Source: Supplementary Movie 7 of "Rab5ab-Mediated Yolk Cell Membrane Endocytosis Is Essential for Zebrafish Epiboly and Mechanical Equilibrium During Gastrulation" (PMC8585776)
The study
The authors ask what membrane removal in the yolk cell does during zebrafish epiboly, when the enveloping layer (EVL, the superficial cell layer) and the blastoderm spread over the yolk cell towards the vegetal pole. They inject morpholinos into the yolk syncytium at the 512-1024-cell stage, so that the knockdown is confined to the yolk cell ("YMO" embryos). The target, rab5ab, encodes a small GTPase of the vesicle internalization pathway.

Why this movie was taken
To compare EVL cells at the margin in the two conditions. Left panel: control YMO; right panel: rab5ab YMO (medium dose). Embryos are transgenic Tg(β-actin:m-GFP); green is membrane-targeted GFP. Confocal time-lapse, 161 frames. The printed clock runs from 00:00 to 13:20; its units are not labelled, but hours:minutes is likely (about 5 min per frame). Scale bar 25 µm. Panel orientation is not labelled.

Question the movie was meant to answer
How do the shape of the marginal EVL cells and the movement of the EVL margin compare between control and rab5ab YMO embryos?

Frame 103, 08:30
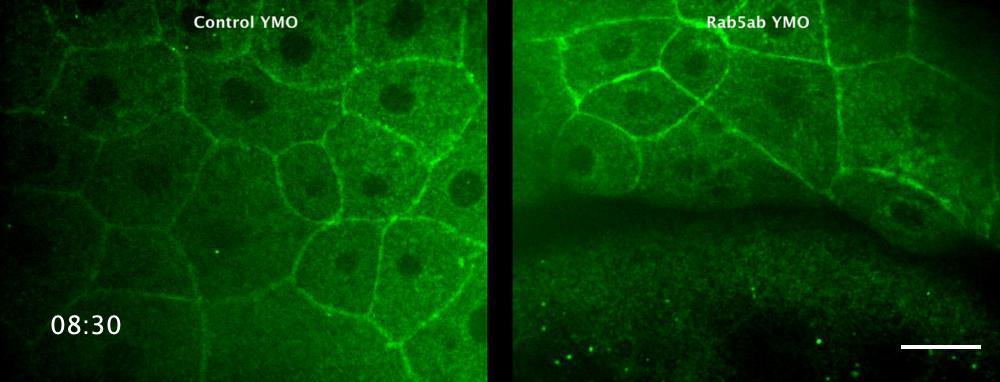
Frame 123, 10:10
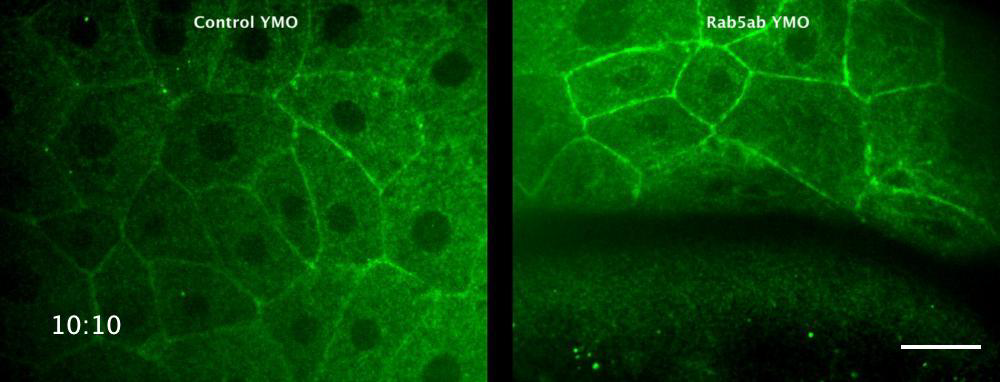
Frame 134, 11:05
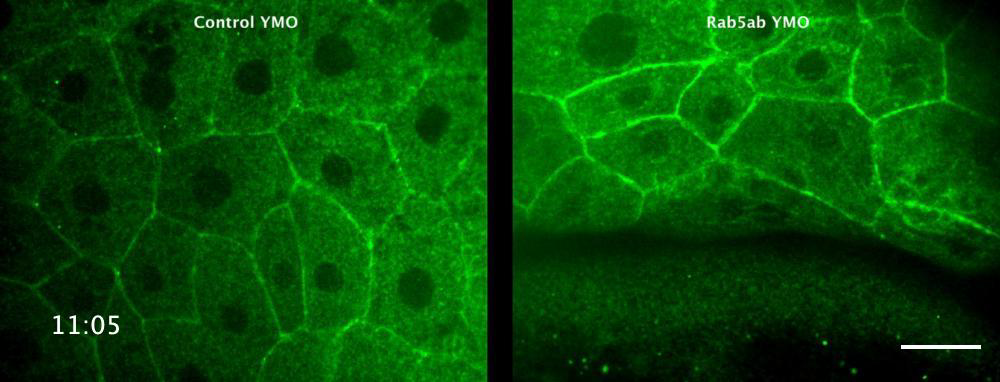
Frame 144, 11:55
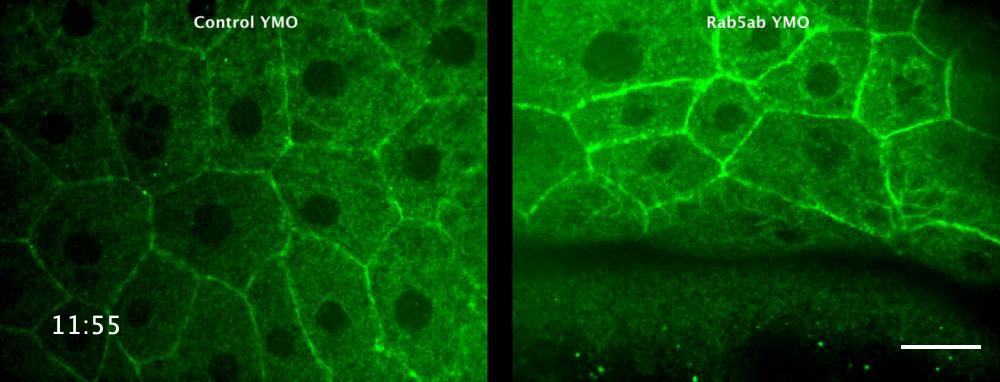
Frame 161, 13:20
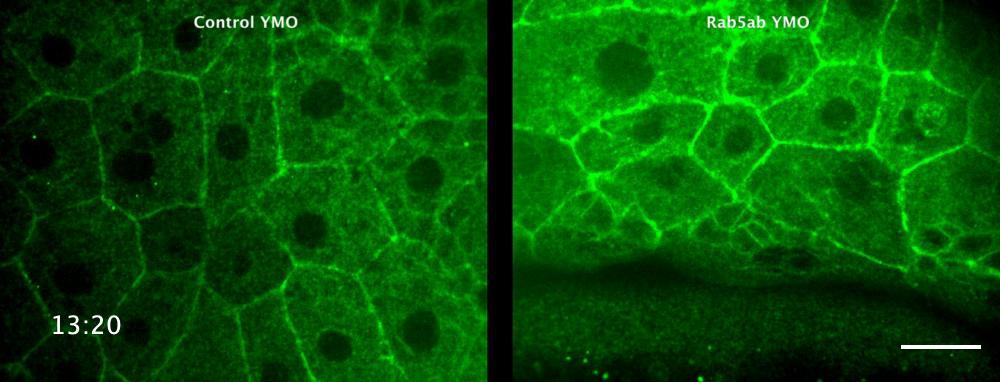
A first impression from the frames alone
Bright curled membrane body inside a single EVL cell. Frames show a compact, GFP-rich, curled or granular body in the middle of one cell, near where its nucleus would lie, clearest at 12:30-13:20; neighbours have plain dark nuclei. The notes do not mention it. Known: embryonic surface epithelial cells can engulf dying neighbours. Candidates are an engulfed fragment, perinuclear endosome or Golgi build-up, a folded nuclear envelope, or the start of division. The morpholino is meant to be yolk-confined, so an endomembrane defect in the EVL would also question that confinement.

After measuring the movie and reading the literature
A surface cell holds a rounded, membrane-rich body
Late in the movie one surface cell of one rab5ab-depleted embryo shows a round, membrane-rich body about 8 micrometres wide beside its lobed nucleus for at least 95 minutes, most simply a dead-cell fragment that the cell has swallowed or is pressing against.

What cannot be tested comes first. The file holds one optical view, one membrane marker and one embryo per condition, so it cannot show whether the body is enclosed, dead or caused by the knockdown.

What is seen is clear. In 1 of 8 inspected rab5ab surface cells, and in 0 of about 14 control cells at the last frame, there is a rounded, membrane-rich body about 8 um wide. It is present in all 20 frames from 142 to 161, about 95 minutes. From frame 143 it is 1.25-1.43 times as bright as the cytoplasm, whereas seven other nuclei are 0.62-0.89. Before frame 142 its place is no brighter than its surroundings. The two panels cannot be compared for frequency: the count is tiny, and the control view is far behind its margin by then.

The first description needs correction. The body is a sphere with a bright rim and granular cap, curled only at first. It does not replace the nucleus, which lies dark, lobed and apparently indented beside it. The lobing starts about ten frames earlier, so the body alone may not explain it.

A splice is unlikely: frame differences and sharpness are steady. The area brightens late, so a slow change in depth may have contributed to its abrupt appearance. Division is unlikely: the one dividing control cell completes the sequence in about ten frames, and this cell does not.

The simplest account is a dead-cell fragment engulfed, or being engulfed from below. Surface cells of this embryo are known to do this with targets of this size (PMC13522565). One measurement went against my first reading. Tracked against four cell corners, the body stays within 1.1 um for 30 minutes, then slips to about 4.6 um and holds there. A body merely lying beneath the cell would do that readily, so I lowered engulfment to about 55% and raised that rival to 28%. An abnormal nucleus or membrane whorl is less likely, since the body has its own border.

The source paper mentions neither the body nor cell death, and none of the figures opened shows it. Bright spots in Fig. 2B of an older rab5ab embryo are too coarse to identify. The two other movies opened lack a membrane marker.

The result is one unmarked example of a probable known behaviour. It does not question the confinement of the morpholino, nor does it test it. A z-stack, an apoptosis dye and a lysosome marker would decide.

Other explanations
1. A rounded or dying deep cell, or bleb, under the thin EVL cell and not enclosed: 28%. For: the slip of about 4.6 um, abrupt appearance, late brightening, and small membrane outlines appearing near the margin at frames 151-161. Against: within 1.1 um of the cell for the first 30 min and again at a steady offset for the last 30 min; no other deep-cell outline around it.
2. Abnormal nucleus, folded envelope, membrane whorl or the host cell starting to die: 10%. For: nuclear lobing and bars from about frame 131, before the body. Against: a separate round rim, with dark nucleus outside it; the cell keeps its outline.
3. Golgi, endosome or lysosome build-up, or a rab5ab effect in the EVL through morpholino leak: 5%. Against: 1 of 8 cells only, one sharply bounded sphere. Leak was not measured in this embryo; the tagged morpholino in Supplementary Figure 1 is concentrated in the yolk margin.
4. Division: under 2%. The one control cell seen dividing loses its nucleus and splits within about ten frames; this cell does not in 20 frames.
5. Noise or display artefact: under 1%.

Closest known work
PMC13522565 (opened in passages) is the nearest: zebrafish EVL cells engulf apoptotic targets by basal phagocytic cups and form phagosomes while keeping their apical shape. Same: tissue, broad stage, size class. Differs: death there was induced by Bax; here one unprovoked body in a rab5ab yolk morphant with no death marker. What is left as new: only this single unmarked example.
Hoijman et al. 2021 Nature 590:618 (reference 8 of that paper): the earlier primary report; not found by search, not opened.
PMC12912265 (not opened, abstract only): Rab5ab macropinocytosis in the yolk cell, not EVL engulfment.
PMC10958491 (not opened, abstract only): nuclear-envelope membrane aggregates in larval fish skin; a lead for rival 2.

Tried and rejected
Automatic bright-disc searches failed: they chose junction vertices and label or margin edges and did not rank this body first, so absence elsewhere rests on inspection by eye. My first claim that the body keeps within 3 um of its cell came from hand-marked end points; tracking showed a slip of about 4.6 um and it is withdrawn. Control nuclear ratios in a check were discarded because several positions were misplaced. Transient blobs at frames 107-109 and 132-133 were examined as entering fragments: 2-3 frames each, no link traced. The small ring at frames 43-68 is smaller and in another place. Following the earlier small projecting cell showed no fragment passing to this cell. A control cell has dark round vacuoles beside its nucleus from about frame 134: odd inclusions are not confined to the knockdown, though these are dark and not GFP-rich.

